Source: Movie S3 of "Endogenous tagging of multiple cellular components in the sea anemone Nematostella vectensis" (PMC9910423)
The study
The authors use CRISPR/Cas9 to insert fluorescent protein sequences into genes at their own loci in the sea anemone Nematostella vectensis, so that proteins are tagged at their endogenous level, and then image the tagged proteins in live embryos and polyps.

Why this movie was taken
It is part of the basic description of the mNG::sec61b knock-in line. Sec61b, a marker of the endoplasmic reticulum (ER), carries mNeonGreen at its N-terminus. The embryo is live, at the 32-cell stage, and is the same one shown as a z-stack in Movie S2; no treatment is mentioned. There is a single greyscale panel, in which brighter means more mNG::Sec61b signal, with the focus at the level of the cell cortex. It has 30 frames; the printed clock runs from 0 to 66.41 s, so about 2.3 s apart if evenly spaced. Scale bar 10 µm. The authors note that some bleaching occurs, so overall brightness is not a reliable measure over time.

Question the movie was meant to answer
How is the tagged ER protein arranged at the cell cortex of an early embryo, and does that arrangement change over about a minute?

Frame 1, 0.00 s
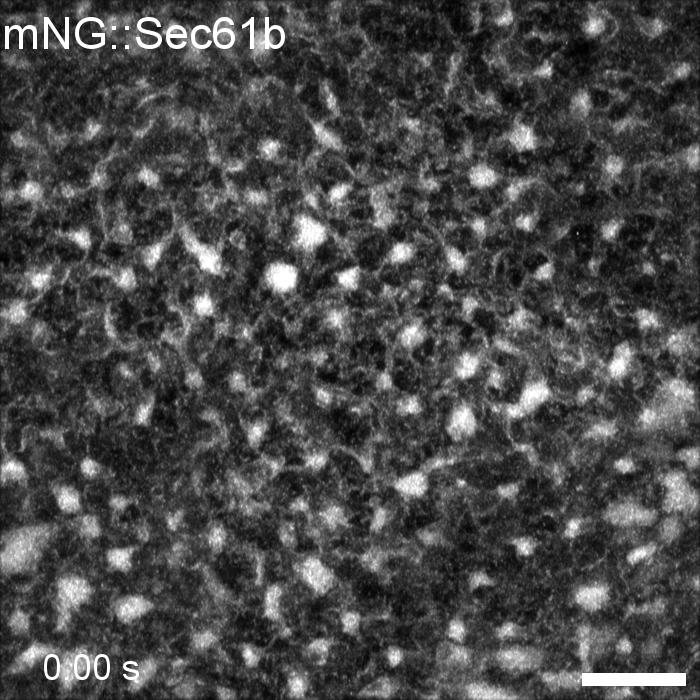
The endoplasmic reticulum of a cleaving *Nematostella* embryo forms a membrane network just beneath the cell surface. Sec61β is a small, tail-anchored subunit of the Sec61 translocon, the channel through which new proteins enter the ER. Its N-terminus faces the cytosol, so mNeonGreen tagged there marks ER membrane at the protein's native level. In other cells, the ER is one continuous system of tubules and sheets that makes membrane and secretory proteins and stores calcium. Motors, growing microtubules and membrane fusion keep remodelling it, and early blastomeres must also share it out at each rapid division. The movie asks whether the cortical ER holds its layout or rearranges within about a minute.

At this moment the ER is strikingly uneven. Dense patches, mostly 1.5–3 µm across, are scattered through a fainter mesh, and some taper into strands, as if patch and network were continuous. The patches are probably local accumulations of stacked or tightly folded membrane, though ER rising into focus from deeper cytoplasm could look similar. The mesh wraps around small unlabelled spaces, probably yolk or other granules that exclude ER. No nuclear envelope or spindle is evident at this cortical level, so the cell-cycle phase is unknown, and one frame cannot show which structures persist.

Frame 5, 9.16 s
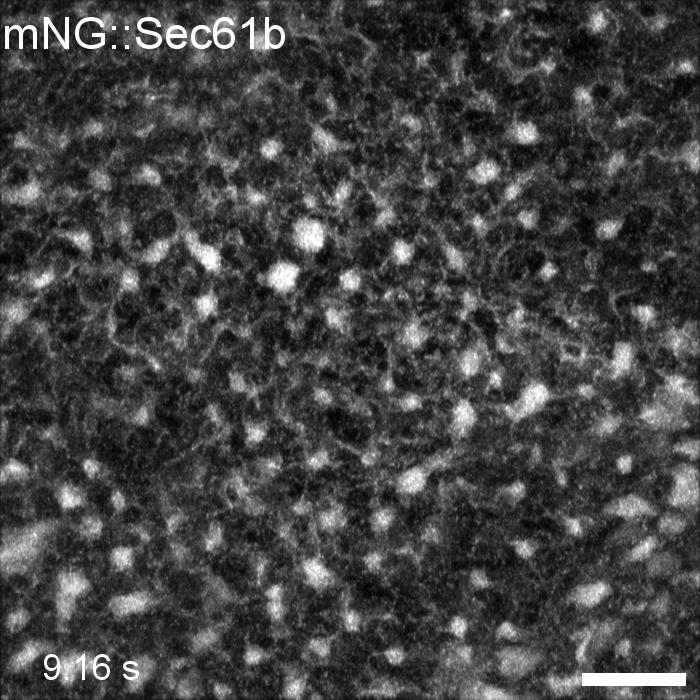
The cortical ER is behaving on two timescales: its dense patches hold their places while the fine mesh between them keeps rearranging. Nearly every prominent patch, including the brightest neighbouring pair, can be followed across these 9 s with shifts mostly under 1 µm, so the patches are persistent ER domains rather than brief pile-ups of membrane. Their edges do change: some tapered patches become more compact, while another keeps a strand trailing from it. In contrast, a thin strand below one elongated patch fades away, and loops around the unlabelled spaces change shape within a few seconds.

Such speed fits tubules extending, sliding and fusing, as in other cells, perhaps with granules jostling the mesh; strands slipping out of the thin focal plane could look the same. The patches are probably crowded or anchored enough to resist this motion. Stable position does not mean static contents, since Sec61β could still diffuse between patch and mesh unseen.

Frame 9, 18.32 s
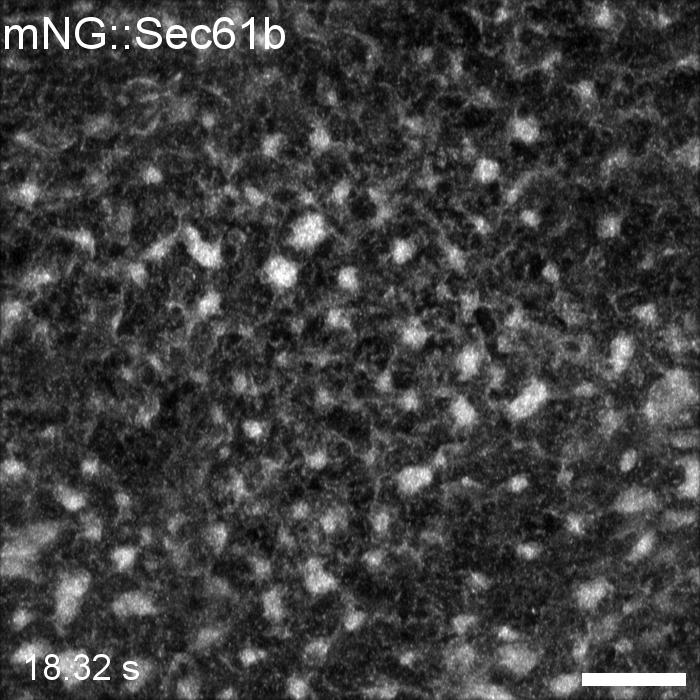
The cortical ER keeps its patchwork, but individual patches are pliable: they change outline while nearly holding position. The brightest pair and about nine in ten patches have moved less than 1 µm, now over 18 s in total. One elongated patch bends, then loses its tapered end to become a blunt rod. A neighbour's broad trailing strand narrows and kinks, leaving a short knob by 18 s. This suggests membrane being drawn in or redistributed along connected tubules, though tilting out of focus could mimic it. A thin strand repeatedly spans the gap from the rod to a small nearby patch, strengthening the case that patches and mesh are continuous.

The patches do not all behave alike. A large, softly focused domain at the edge of the imaged area becomes rounder and more even, while a smaller patch beside it grows diffuse, perhaps by loosening or sinking below focus. Patches all along that side have edged the same way, by about 0.7 µm, so the cortex there may be flowing slowly, or the cell or embryo turning. Elsewhere, a long winding strand in the mesh is lost as other curved strands appear. With no widespread merging, the shape changes look like local remodelling on top of a slow regional drift.

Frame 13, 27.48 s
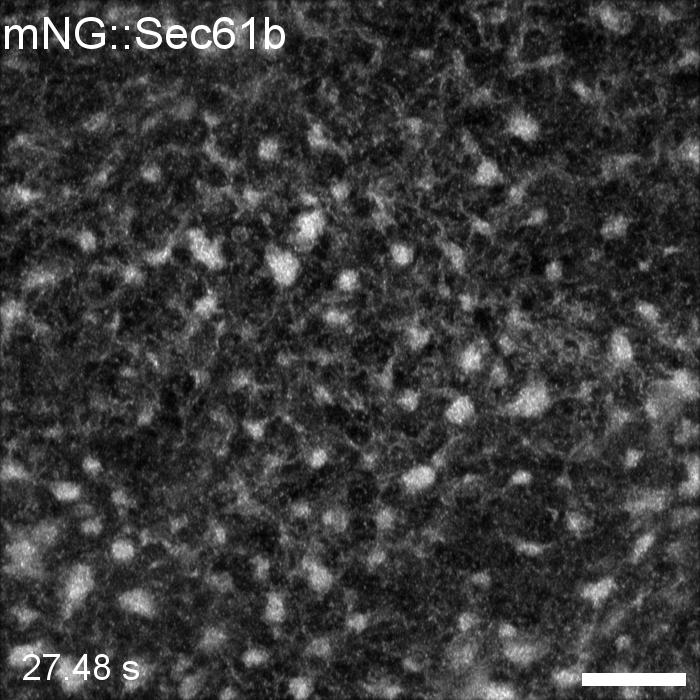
The cortical ER's patches are remodelling reversibly while still staying near their places: membrane that seemed to be drawn in is now extended again. The patch left with a short knob at 18 s sends a strand back out, lengthening from about 23 s into a thin process several micrometres long that points at a neighbouring patch. The rod nearby loses its parallel sides and becomes a broad wedge, and a small compact patch flattens into a thin crescent. The large domain at the edge of the imaged area breaks from its even, round outline into a ragged shape with a denser knob, so its earlier rounding was a passing state rather than a trend.

Such back-and-forth fits membrane shifting between dense domains and connected tubules, perhaps pulled by motors or growing microtubules, although neither is labelled and tilting through the focal plane could contribute. The brightest pair also changes outline, yet stays in place to within about 1 µm, and the gap between its members begins to brighten. The patchwork therefore persists over 27 s despite continual local reshaping.

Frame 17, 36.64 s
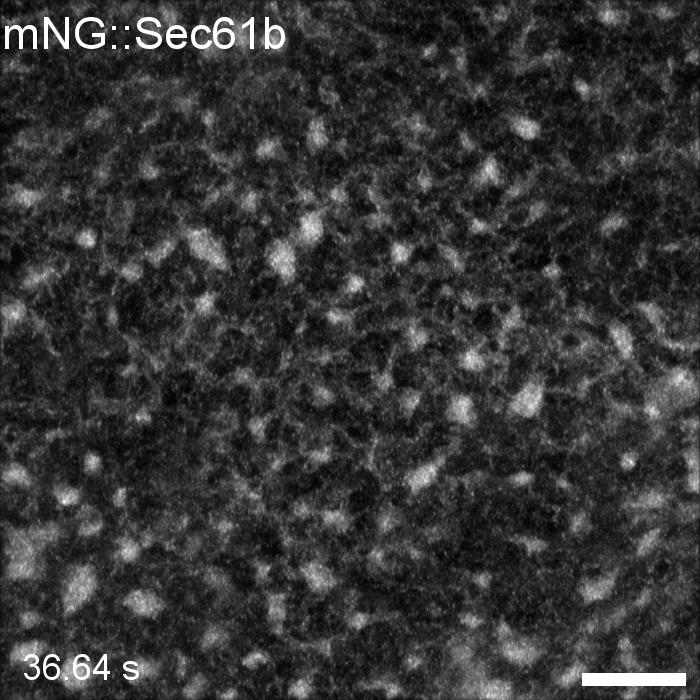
The cortical ER keeps its patchwork into a fourth 9-s interval, but its brightest pair is drawing together. One member narrows and now lies about 1.7 µm from where it began, mostly toward its partner, while Sec61β signal in the gap rises from about 1.5 to 2 times the mesh level. Membrane is probably filling the space between them, although a connection rising into focus would look the same.

The patch with the regrown strand extends it almost to a neighbouring patch by 32–34 s, then by 36 s stretches along the same axis as the strand thins and blurs, perhaps because tubule membrane is drawn back or leaves focus. The neighbouring wedge loses its sideways taper and becomes upright and compact. Near the large domain at the edge of the imaged area, a small compact patch elongates, with a curved strand beside it by about 34 s, so extension and withdrawal occur side by side.

Not all thin strands are short-lived: one small patch keeps an upright tail throughout, which refines the earlier picture of a constantly changing mesh. Perhaps microtubule attachment or membrane junctions steady some tubules.

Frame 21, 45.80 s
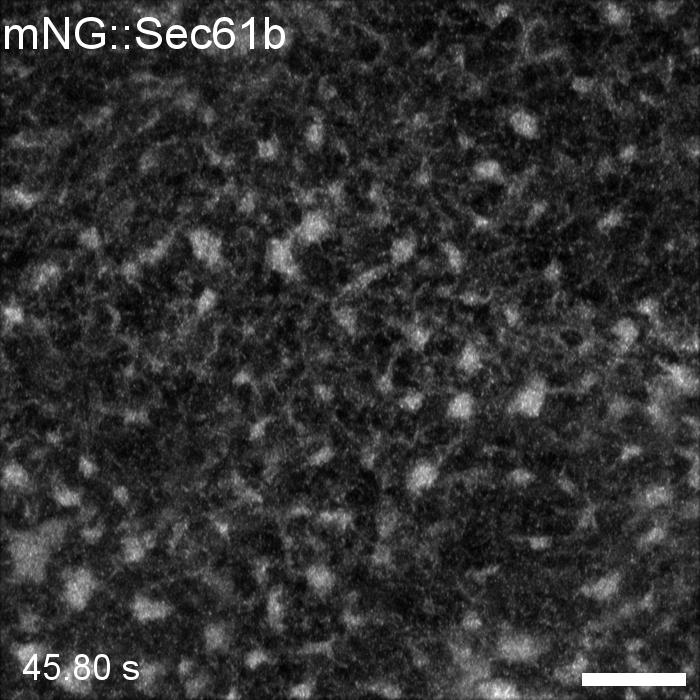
The cortical ER converts compact membrane into linear processes and bridges while its patchwork broadly stays put. The clearest case is a small central patch that stretches between about 37 and 46 s, from under 3 µm to a process roughly 5 µm long, directed toward a neighbouring patch. The neighbour barely moves, so this looks like membrane pulled out locally, perhaps along a microtubule or by a motor. Whether the two fuse cannot be resolved, and a tubule rising into the focal plane could look similar. The brightest pair, closing since about 27 s, is now joined by a link more than half as bright as its fainter member.

The opposite change happens near the large domain at the edge of the imaged area: the patch that had elongated by 36 s rounds up by about 41 s, then turns ragged. Another stretched patch becomes rounder while a thin strand still leads along its former axis to a neighbouring patch, which fits membrane moving between a dense body and a connected tubule. The patch with the upright tail still keeps it, so some tubules do last for tens of seconds.

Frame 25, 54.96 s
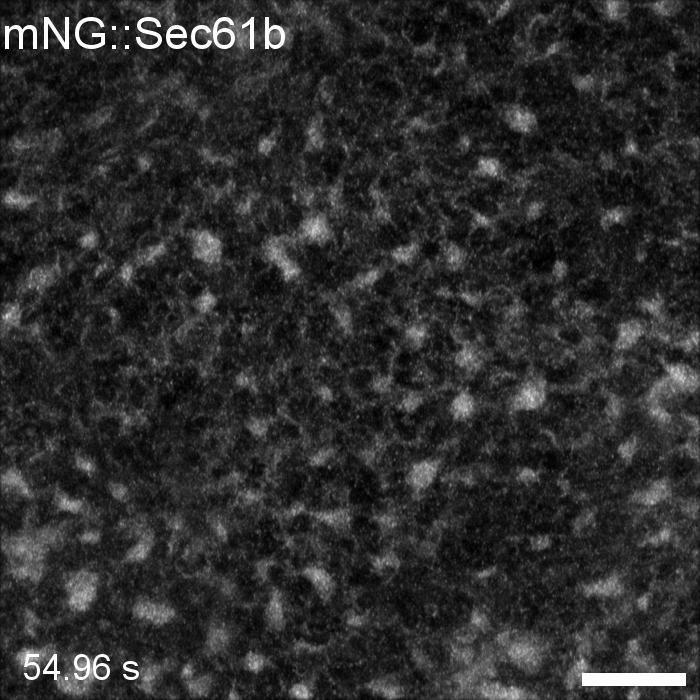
The cortical ER's dense patches can join through a broad bridge and then partly separate. The brightest pair, already linked at 46 s, forms one bent shape at 48–53 s; the link then dims, and by 55 s the member that had moved is a narrow rod about 5 µm long. Signal between the two is still about twice the mesh level, so the pair probably shares membrane throughout, with more of it shifting briefly into the connection. A bridge tilting through the focal plane would look similar.

The process drawn out earlier from the central patch comes closest to its neighbour at about 50 s, when the two make one line roughly 10 µm long, and then a dimmer gap reopens. Their alignment hints at shared tension or a common track, such as a microtubule. By 55 s many patches on the slowly drifting side of the field are also elongated along one slant, broadly that of the drift, so tension or microtubules may act on the cortex more widely there; neither is labelled. Elsewhere, the large domain at the edge of the imaged area resolves into a hook around an unlabelled space, perhaps ER wrapping a granule. A thin strand beside one large patch lasts throughout.

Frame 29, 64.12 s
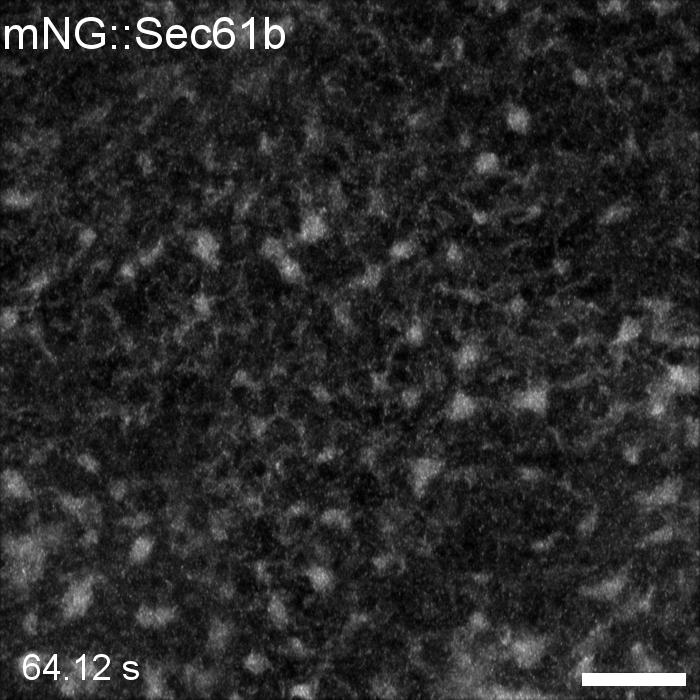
The cortical ER's dense patches sprout corners and short points while staying near their places, which fits membrane being pulled at a few attachment sites. One rounded patch draws out a tip by about 60 s and keeps a triangular outline through 64 s. The patch that earlier sent out the long strand also becomes a pointed triangle, the large patch nearest the first becomes angular, with a strand running from one corner, and a smaller patch gains a short tail by 62 s. Tubule junctions, motors or microtubules could supply such local pulls, although a tilt through focus could also reveal a corner.

The central patch and its stretched neighbour remain lined up end to end, with a dim gap between them, and the central one shortens from about 5 to 4 µm. The rod of the brightest pair thins at its middle into two lobes. The hook loses its open curve as its arm becomes compact, so any wrapping of a granule was brief. After 64 s most patches are still recognizable, but more than half now lie over 1 µm from where they began: the ER conserves its overall layout while reshaping its membrane and slowly shifting.

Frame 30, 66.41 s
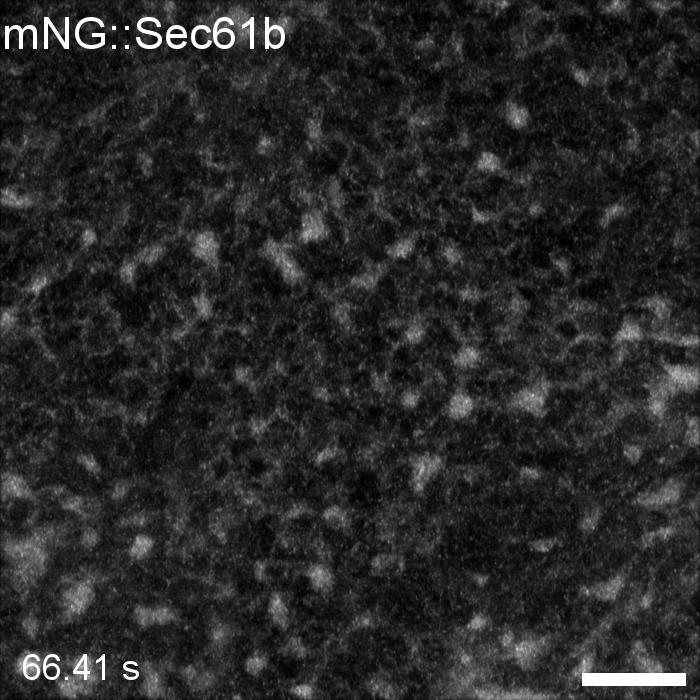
The cortical ER undoes several of its latest shape changes within a single 2.3 s step, so these corners and gaps were brief fluctuations. The patch that had drawn out a tip is round again, as if the pull on its membrane had been released, although its large neighbour still has a corner. The two lobes of the brightest pair's rod rejoin into one continuous body, so the split was a temporary thinning within connected membrane, or a dip out of focus, while the link to its partner fades further.

The fine mesh turns over just as quickly: a thin process between patches shrinks to a short stub, while a curved strand becomes clearer beside a dark space nearby. The prominent patches barely shift in this step.

Over 66 s, then, the cortical ER keeps a recognizable patchwork while patch outlines and tubules fluctuate and small displacements add up. Patches end a median of about 1.3 µm from their starts: about 2.5 µm, all in one direction, on one side of the field, and about 1 µm elsewhere. The fine mesh loses half of its frame-to-frame resemblance within about 14 s, whereas the patch pattern takes about 46 s. What slows the patches, perhaps cortical cytoskeleton or simple crowding, remains untested here.

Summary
The cortical ER of this 32-cell embryo consists of dense patches, probably folded or stacked membrane, apparently continuous with a finer mesh around unlabelled spaces. Endogenously tagged Sec61β reports where that membrane lies. The two parts change at different rates: the mesh loses half of its frame-to-frame resemblance within about 14 s, while the patch pattern takes about 46 s, although a few thin strands and one tail lasted for tens of seconds. Patches are pliable. One patch's trailing strand shortened by 18 s, grew back nearly to a neighbouring patch by 32–34 s, and remained as a thin line until about 53 s. A central patch stretched from under 3 to about 5 µm at 37–46 s. The brightest pair drew together from about 27 s, was broadly bridged at 46–53 s, and then partly separated. This fits membrane shifting between patches and tubules, perhaps through motors, microtubules and fusion, none of which is labelled. Positions are conserved only loosely: by 66.41 s patches lie a median of 1.3 µm from their starts, and about 2.5 µm on one side of the field.

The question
The movie answers it partly. Arrangement is clear: at 0 s, Sec61β membrane forms scattered dense patches, mostly 1.5–3 µm across, within a fainter mesh. It does change. Across the 0, 18.32, 36.64, 54.96 and 66.41 s frames many patches can still be followed, while outlines, strands and modest positions alter; the 64.12–66.41 s step shows how quickly shapes reverse. No wholesale loss or merging of patches appears. Overall brightness falls by nearly half, as bleaching would cause, but the brightest patch membrane stays about 3.5 times brighter than the typical mesh level, so there is no sign of a large net exchange between the two; small transfers and out-of-focus membrane cannot be judged. One focal level cannot separate membrane movement from movement through focus. Cell-cycle phase in this movie and changes over longer times remain unknown. The companion z-stack shows closed nuclear envelopes in two cells, so these were in interphase then, but the two recordings are not linked in time.

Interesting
1. Patches drift regionally. On one side of the field all 17 tracked patches move in a common direction, by about 2.5 µm in 66 s, while patches elsewhere move about 1 µm. This could reflect cortical flow, cell-shape change or embryo rotation. Confidence in the drift is high, in its cause low. Tracking patches with labelled membrane and actin in fast z-stacks would test it.

2. Patches become more elongated, and on the drifting side they share one slant by 55–66 s that was not clear at the start. Microtubules, tension or the flow itself might align them. In other cells Sec61β itself binds microtubules directly (PMC6019657), so such a link is plausible, but nothing here reports microtubules. Confidence in the alignment is moderate, since it rests on about 25 patches and focus matters. Imaging microtubules together with ER, then depolymerizing them, would test it.

3. Patches outlast the mesh around them despite changing outlines and transient bridges. They may be membrane reservoirs. Candidates include dense tubule matrices, which ordinary microscopy mistakes for sheets in other cells (PMC6314542), or annulate lamellae, the pore-bearing ER stacks that feed growing nuclei in early *Drosophila* embryos (PMC4967450). Persistence is well supported; identity, exchange and reservoir function are guesses. Photobleaching one patch would test Sec61β exchange, electron microscopy or a nuclear-pore marker would reveal what the patches are, and following them through division would test their use.

